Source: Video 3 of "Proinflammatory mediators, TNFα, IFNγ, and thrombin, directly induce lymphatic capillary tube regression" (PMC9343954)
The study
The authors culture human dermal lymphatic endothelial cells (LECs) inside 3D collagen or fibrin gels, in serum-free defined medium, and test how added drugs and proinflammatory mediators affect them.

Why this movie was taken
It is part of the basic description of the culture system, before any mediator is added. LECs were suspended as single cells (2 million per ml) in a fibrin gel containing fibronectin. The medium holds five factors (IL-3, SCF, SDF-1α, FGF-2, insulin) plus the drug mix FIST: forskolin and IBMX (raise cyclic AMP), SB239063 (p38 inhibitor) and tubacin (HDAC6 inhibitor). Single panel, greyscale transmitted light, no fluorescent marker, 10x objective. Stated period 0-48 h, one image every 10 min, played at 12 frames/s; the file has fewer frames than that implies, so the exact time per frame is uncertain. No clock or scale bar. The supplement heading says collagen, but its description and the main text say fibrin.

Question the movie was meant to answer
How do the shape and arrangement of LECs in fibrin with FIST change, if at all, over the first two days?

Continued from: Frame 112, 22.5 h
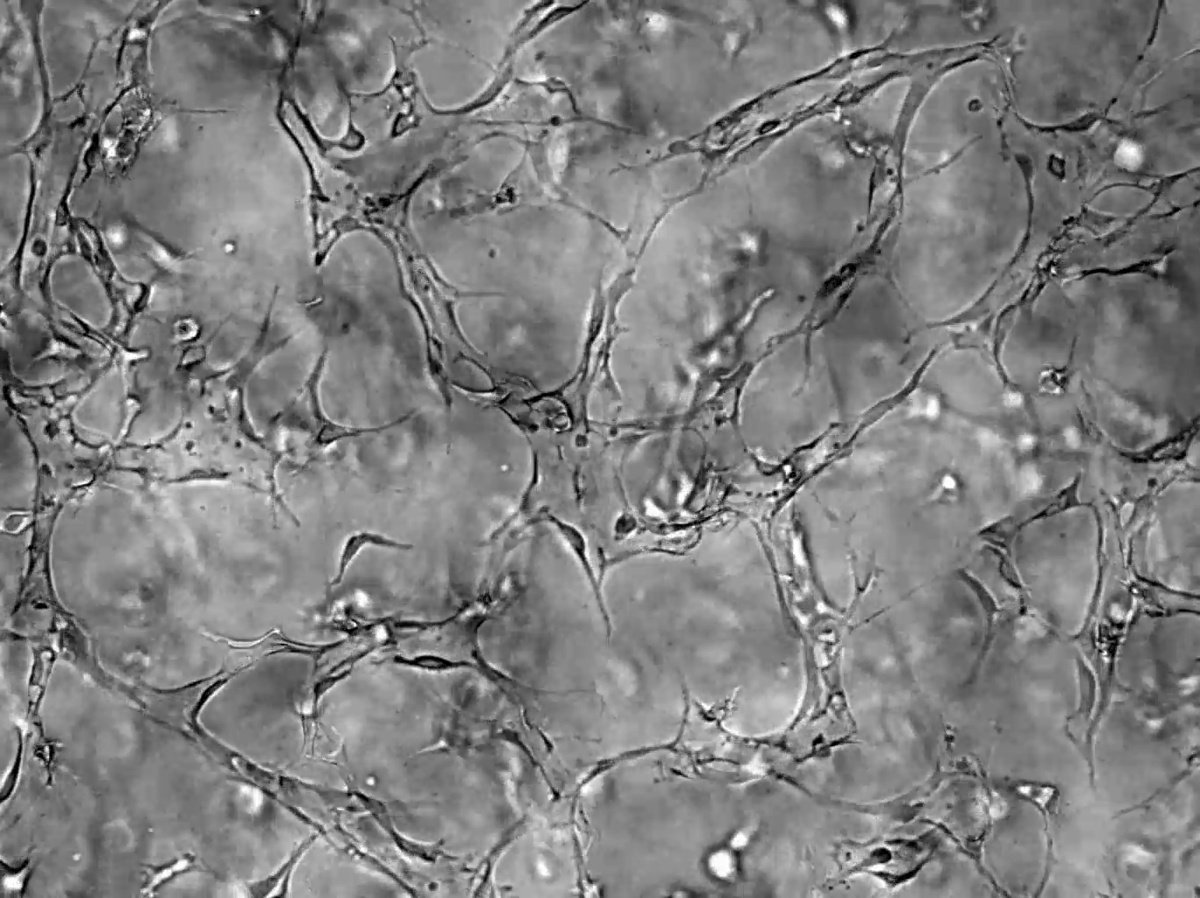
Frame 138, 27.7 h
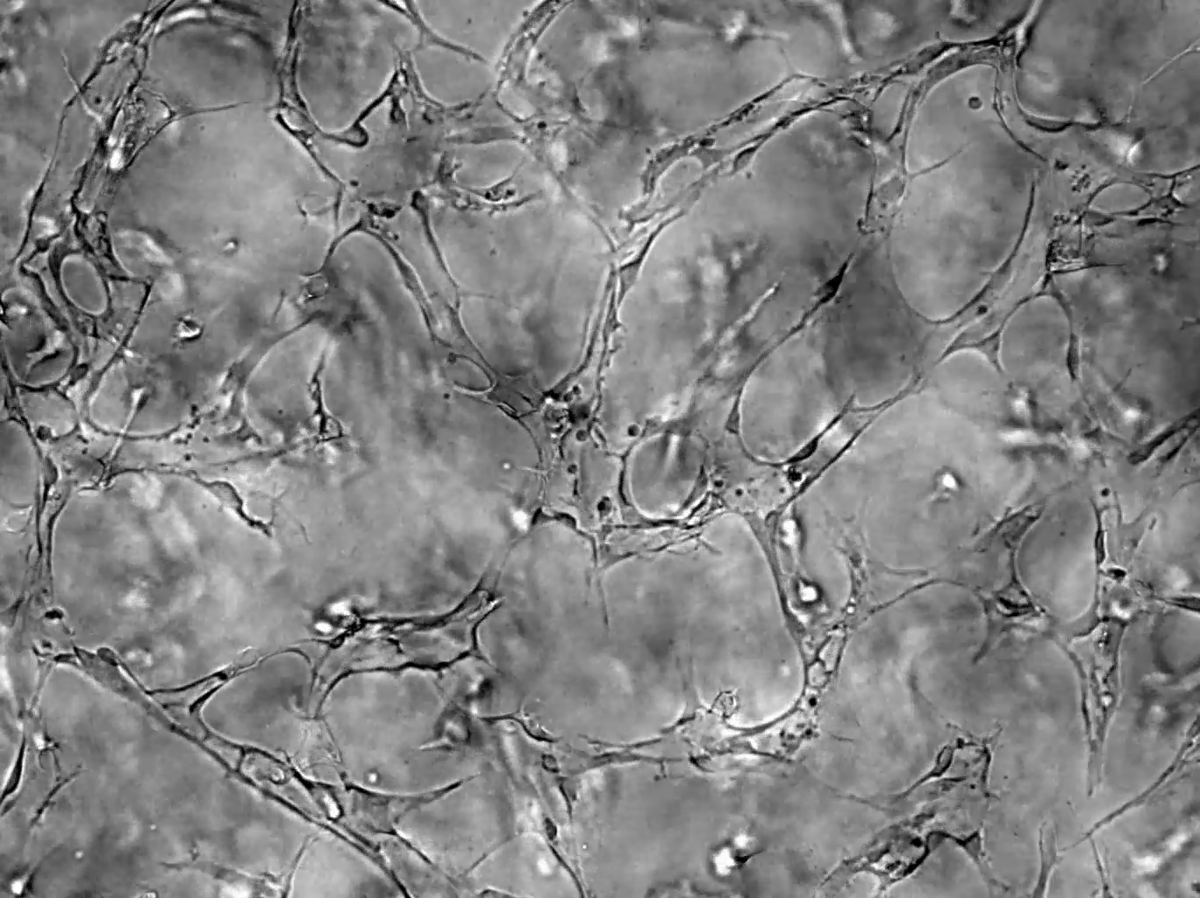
The LECs are concentrating the network into fewer continuous cords, and narrowing some of the gel-filled openings between them. A cord already linked the upper-right strand to the branch from the central cluster; the strand's remaining free end now draws down beside it, and by 27.7 h the two form one long cord around a small oval gap, with the process from the upper left joining at a shared node. Over the same hours the parallel descending limb thins and loses its middle, leaving a stretched spindle cell. Probably the new route takes over tension, though part of the limb may have left focus.

On the left, cells reach the neighbouring strand by about 25 h, and their shared band gains arched edges. A lower process swells at its tip, lengthens until about 26.9 h, then becomes irregular. Above this band and in the central cluster, smooth-walled rings stand out. Both were cell-free meshes with cells around them by about 7-9 h, and the one above the band has since shrunk to little more than half its length, so they most likely enclose gel rather than lumen.

The small dark cell's spreading was brief: it rounds at 23.3 h, crumples into a shrinking remnant beside the lower cluster and is gone by about 25.5 h. Death fits this best, but joining or focus loss is not excluded.

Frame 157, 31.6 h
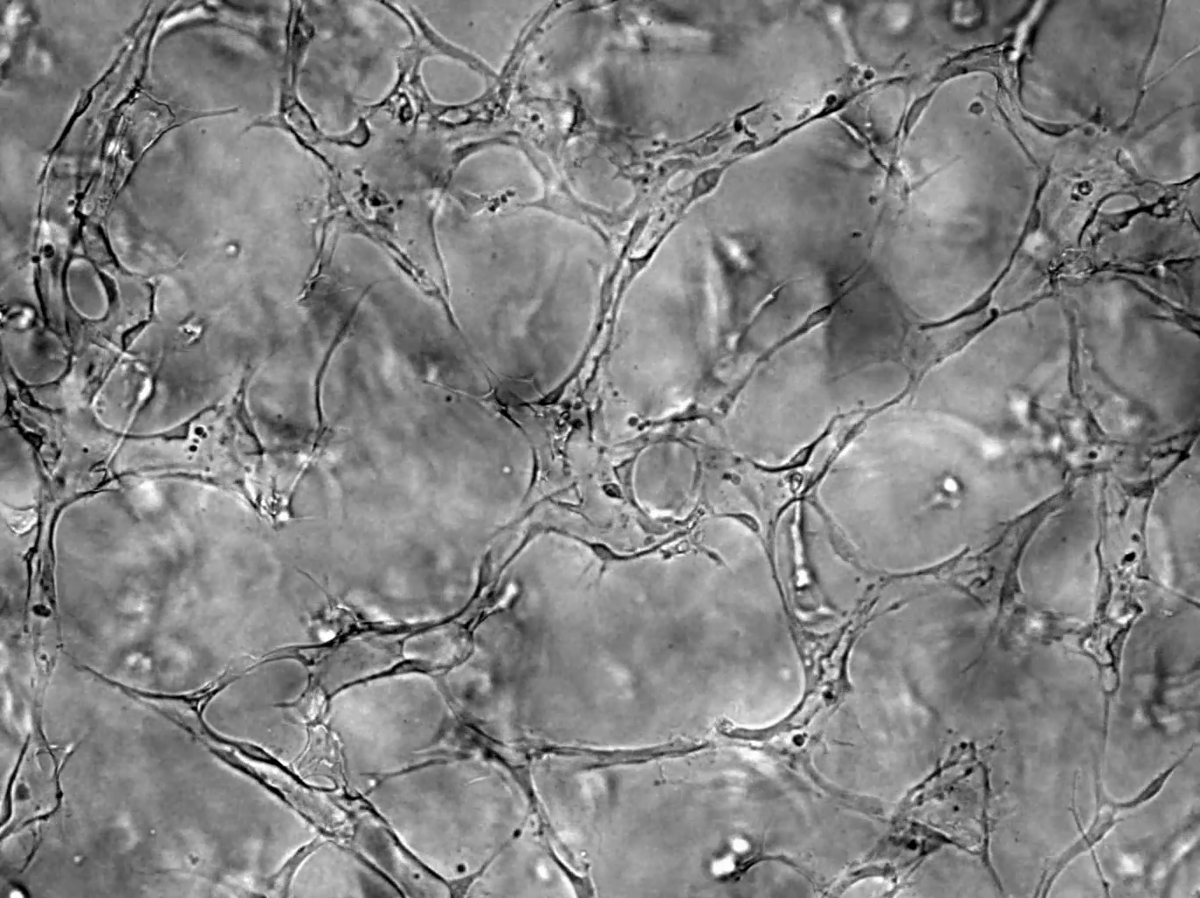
The LECs are still rewiring a mature-looking network, and cells within its cords can divide. At the lower left, a spread cell in the cord rounds up at about 28.0-28.4 h, splits into two round bodies by 28.6 h, and both flatten and stretch back into the cord by about 29 h, a sequence best read as division. At 31.6 h a cell in the upper-right cord is also rounding, with a darker line across it. Growth therefore adds cells to existing cords, alongside exchange of links.

Exchange continues. The cord from the upper-left node toward the central cluster loses its lower end at about 31 h; the retracting cells settle against a neighbouring thin strand, which now carries that connection. By 31.6 h only a fine thread crosses the lower-left corner, undoing the arc formed by 22.5 h. The central cluster's lower-left link sharpens into a continuous cord, and cells on the right complete a rounded loop from about 29.6 h. On the left, the band's rightward arm retracts around 29 h, then two processes converge on the lower tip by 31.6 h. Local imbalances in pull, adhesion and junction strength probably drive these exchanges.

The upper-right cord keeps one tight border while the other splays into a loose web, weakening the earlier hint of a stable tube, though focus may contribute.

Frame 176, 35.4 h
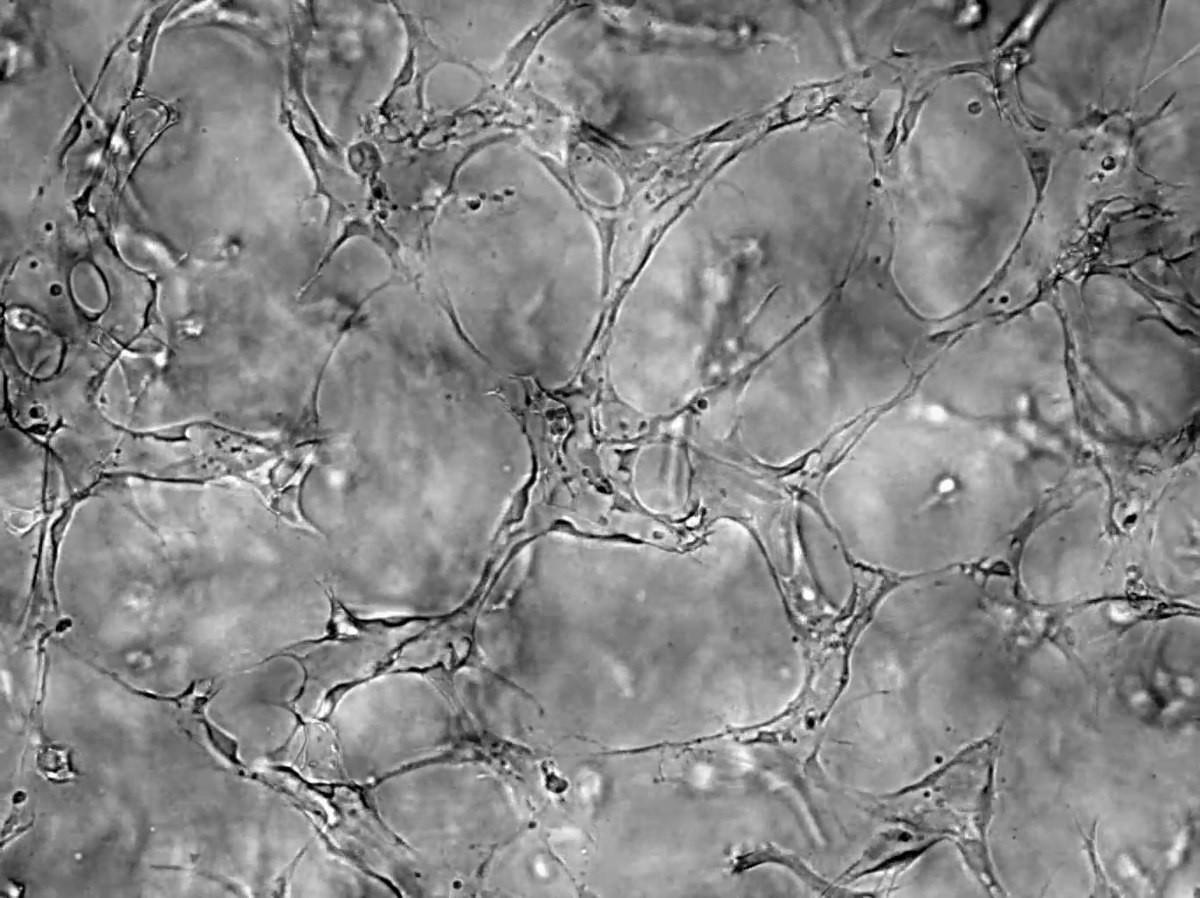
The LECs are concentrating adhesion and pull into fewer links while restoring some routes they had dropped. In the upper-right cord, the rounded cell splits into two elongated bodies lying end to end by about 32.2 h, a probable division, and these stretch along the cord. The left band lengthens and narrows, its lower arch flattening, as its tip and the incoming curved process tangle at about 34 h and remain in contact. Dark bodies inside the band persist, possibly vacuoles or debris.

The upper-right descending limb is continuous again from about 32.5 h, closing a smooth oval mesh; the earlier idea that the parallel cord had replaced it holds only temporarily. By 35.4 h the limb's lower half is thinning again, and a straight process from the central cluster runs to its middle. Near the parallel cord's upper end, cells hold a triangular web around a small oval opening, probably a gel gap rather than a lumen.

Elsewhere links weaken. The cord beneath the large mesh thins to a thread by 34.8 h, probably as its cells slide toward either end, and the lower cluster's descending strand fades while a compact dark cell remains nearby. On the right, the downward thread disappears as a strand reaching outward sharpens. The network is still exchanging connections, not simply maturing.

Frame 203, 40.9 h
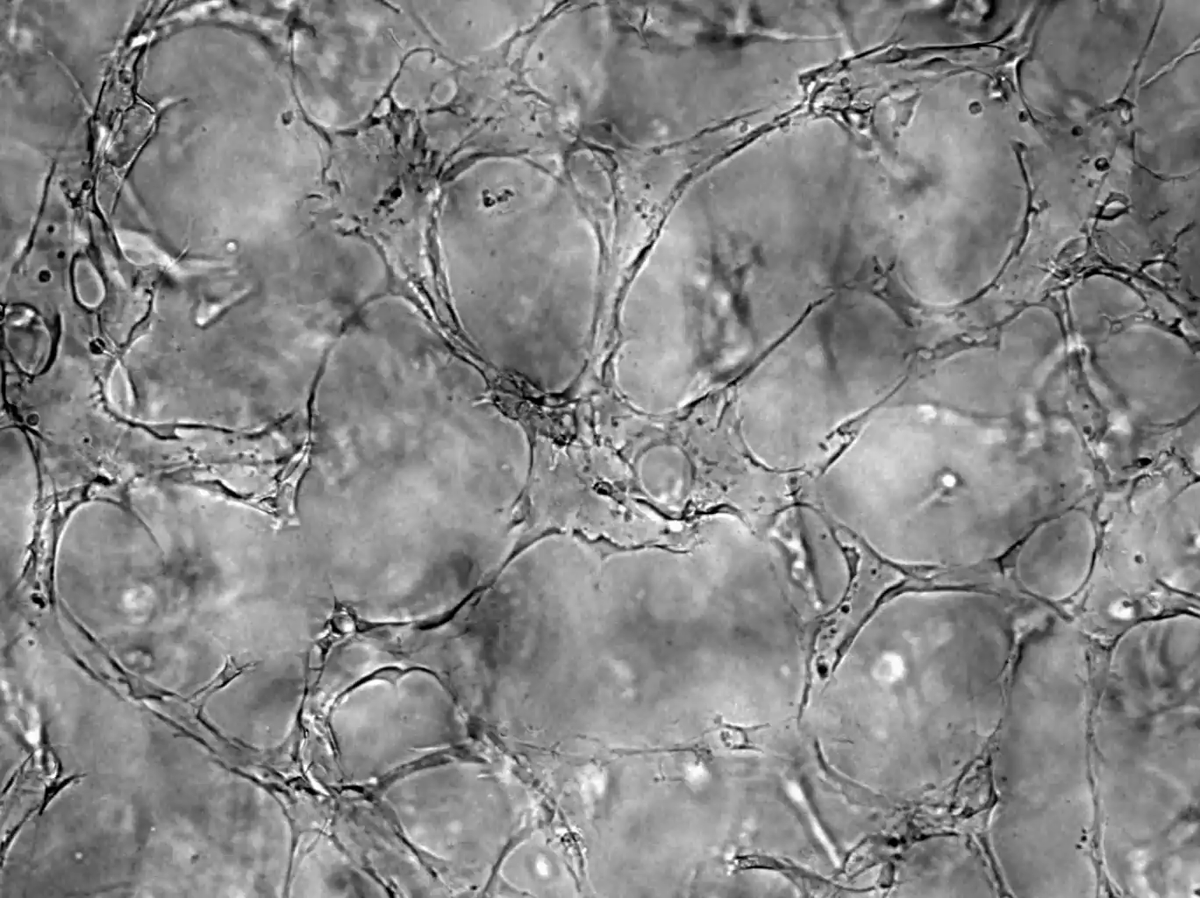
The LECs are knitting the left side into the rest of the network while dismantling part of the upper right. The left band sends out a straight process from about 38 h, then loses it; by 40.9 h the older curved strand has instead thickened into a continuous bridge from the band's tip to the cord above. That cord, reduced to a thin strand at 31-35 h, is now broad and multi-stranded down to the central cluster. The lower-left arc also returns: a thread at 36.7 h, it is a continuous strand by about 38 h and thickens by 40.9 h. Cells probably use surviving threads as tracks, adding bodies and junctions where a link holds tension.

At the upper right, the oval mesh loses its left limb between about 38 and 40 h and opens at the top, while the diagonal process from the central cluster reaches its lower rim. On the right, cells round off a small loop and bridge down to a bunched lower group. The ring in the central cluster persists but narrows, as expected of a gel-filled opening that surrounding cells are closing in on.

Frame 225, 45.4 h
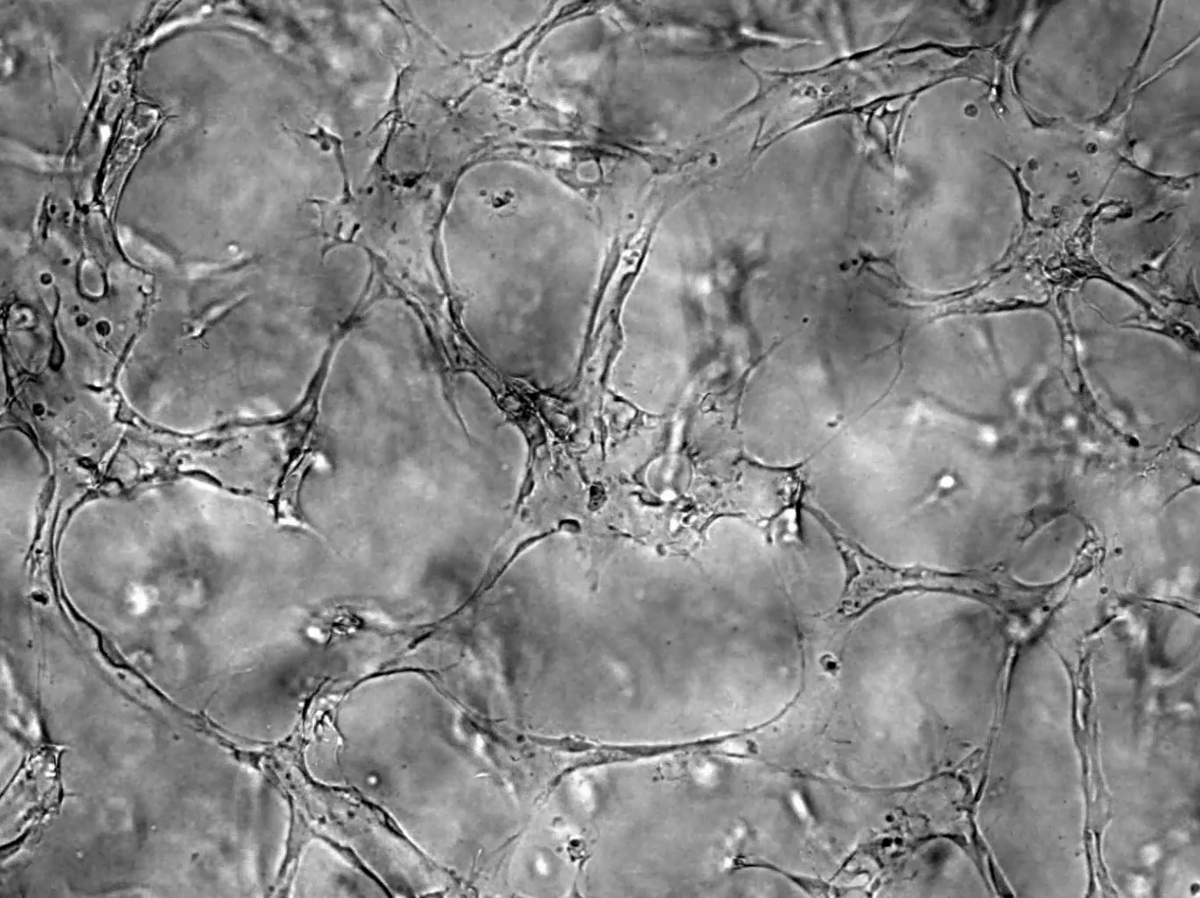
The LECs are fusing neighbouring cords and smoothing them while trimming side branches, so the network coarsens into fewer, larger meshes. At the lower left, two spurs withdraw by about 43 h and the arc becomes smooth and double-bordered. A cell node above the small arch loses its link to the corner by about 44.6 h, leaving an irregular, shrinking clump, as the cord from the central cluster joins the arch directly. Beneath the large mesh, the thread seen since 34.8 h becomes continuous by about 43 h, then thickens into a curved cord, so that loss was also reversible.

The two diagonal links from the central cluster toward the upper right thin from about 41.7 h to traces, and a dark cell beside the large mesh rounds and separates by about 43 h. Meanwhile the upper-right cord flattens into a broad band. Probably, tension and junctions consolidate on surviving routes. Small enclosed openings keep closing: the central cluster's ring is narrower and less distinct but still visible, and the oval above the left band shrinks within a broad pale cell area that holds dark round bodies. This is how gel islands inside spreading cells would behave, not expanding lumens.

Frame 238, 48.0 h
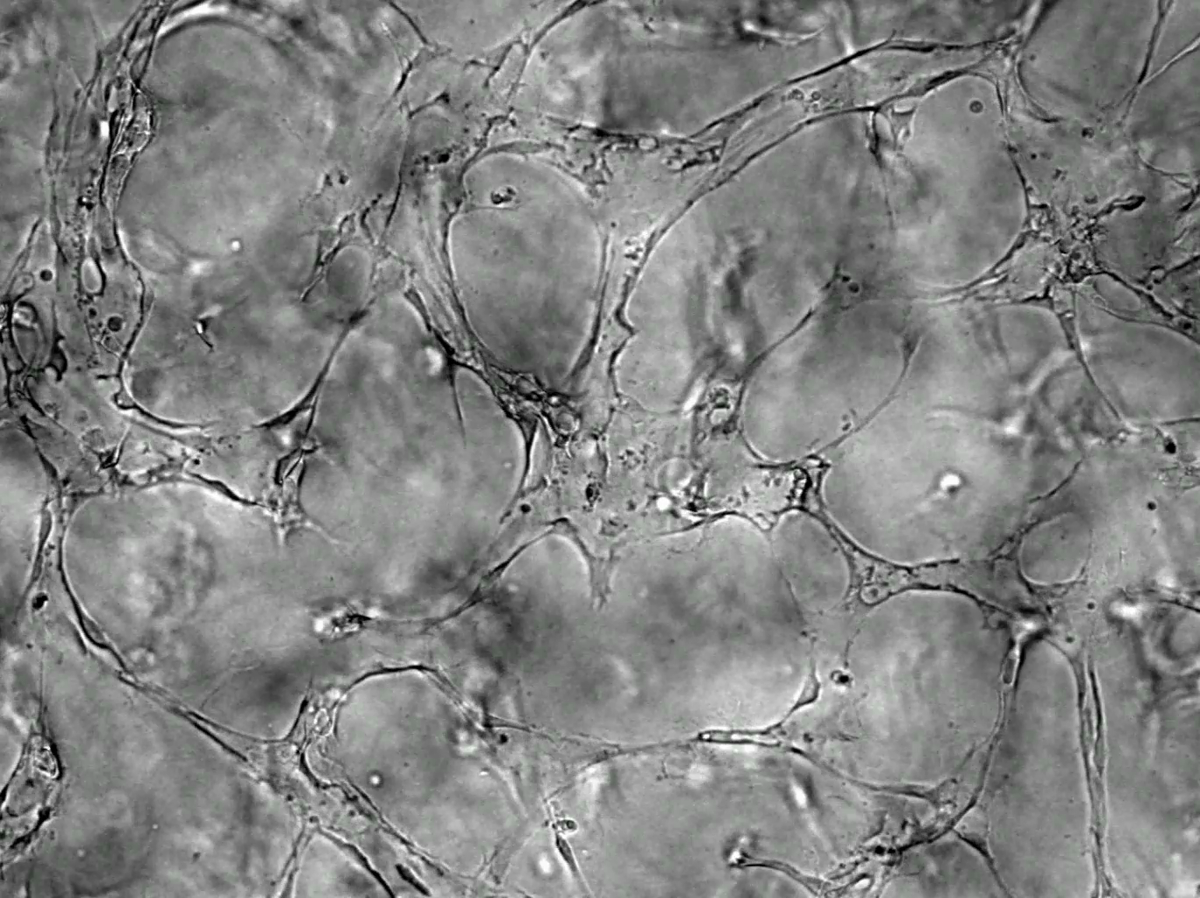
The LECs are fusing the upper-right band with the limb running down to the central cluster, while still gaining and losing side links. By about 47.6 h the band's lower border runs as one smooth arc into the limb, as if cells had slid together along shared junctions under tension. The dwindling diagonals toward the upper right sharpen again, one nearly reaching the right-hand node, so the 45.4 h reading that these routes were being trimmed was premature.

Other consolidations reverse. The cord from the central cluster loses its direct join to the small arch at about 46.2-46.6 h and now ends at the old clump. The cord beneath the large mesh thins, as cells probably gather toward its right corner, and the left band's bridge narrows.

After two days, then, scattered cells have become a branching, multicellular network, kept dynamic probably by shifting tension and adhesion. Some cords look tube-like, but continuous lumens remain unproven.

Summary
LECs dispersed in fibrin rebuilt multicellular tissue by gripping the matrix, reaching neighbours and reorganising under probable shared tension. At 0 h most were rounded or spiky, with a few pairs and chains. By 1-4 h they sent out longer processes, many developed clear, sharply walled chambers, and neighbours lined up into short cords. From 4 to 15 h cells elongated and moved together, local cords joined around cell-free meshes, and most wide chambers narrowed or disappeared. From 15 to 28 h thin strands merged into longer, broader cords with smooth, arched borders. From 28 to 48 h the overall network persisted and at least two cells probably divided within cords (28.4 and 32 h), but individual links broke, thinned and returned; many meshes grew larger while small enclosed ones closed. High cyclic AMP probably favours this by supporting junctions and limiting contractility, and tubacin by stabilising microtubules. The movie does not separate these drugs, and integrin attachment, junctions and tension are inferred from cell shape and behaviour.

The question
Yes: LECs changed from mostly rounded or spiky single cells (0 h) into chambered, elongated cells in short cords (3.8 h), then a branching network (22.5 h) that was still remodelling at 35.4 and 48.0 h. The movie answers this clearly for shape and arrangement, though exact times are uncertain. It only partly addresses vessel formation: parallel-bordered cords and broad pale bands would suit tubes, but flattened cells or paired strands could look similar, so continuous lumens are unproven. The smooth rings are poor lumen evidence, because two traced back to gel-filled meshes that cells slowly closed. The paper's companion movie of fibrin without FIST makes a useful control: LECs there also send out processes and elongate, but few form large chambers, many stay round longer, and their strands remain mostly separate pieces, whereas here most in-focus cell material belongs to one connected network from about 15 h. This supports FIST promoting assembly, but it is one field per condition and cannot say which drug matters. Total cell loss or division cannot be measured reliably.

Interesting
First, the early chambers were largely transient, and few were seen without FIST. They may be macropinocytic vacuoles whose membrane feeds elongation or later lumens, or merely swelling. In other 3D endothelial cultures, vacuoles fuse along acetylated microtubules to make the lumen (PMC5598984), which would suit a role for tubacin. I am confident of their appearance and decline, unsure of their fate. Labelled dextran, membrane and VE-cadherin markers with confocal imaging would decide.

Second, lost links often returned along nearly the same route, as at the lower-left arc and beneath the large mesh. Unseen threads, aligned fibrin or matrix tunnels could guide cells back, though focus drift could mimic some cases. I am moderately confident; fluorescent fibrin, labelled cells and z-stacks would test it.

Third, meshes widened after 22 h, with the average distance from gel to nearest in-focus cell rising by about a quarter, while a bright body right of the central cluster and a fine speck inside the large mesh both stayed within 1% of the field's width from 0 to 48 h. This suggests cells rearranged or cleared fibrin locally, without large sideways gel contraction there. Endothelial sprouting and tube formation with these same five factors requires MT1-MMP signalling (PMC9441561), so local clearing is plausible. Confidence is moderate, from two landmarks. Embedded beads, labelled fibrin, and plasmin or MMP inhibitors would separate traction from degradation.

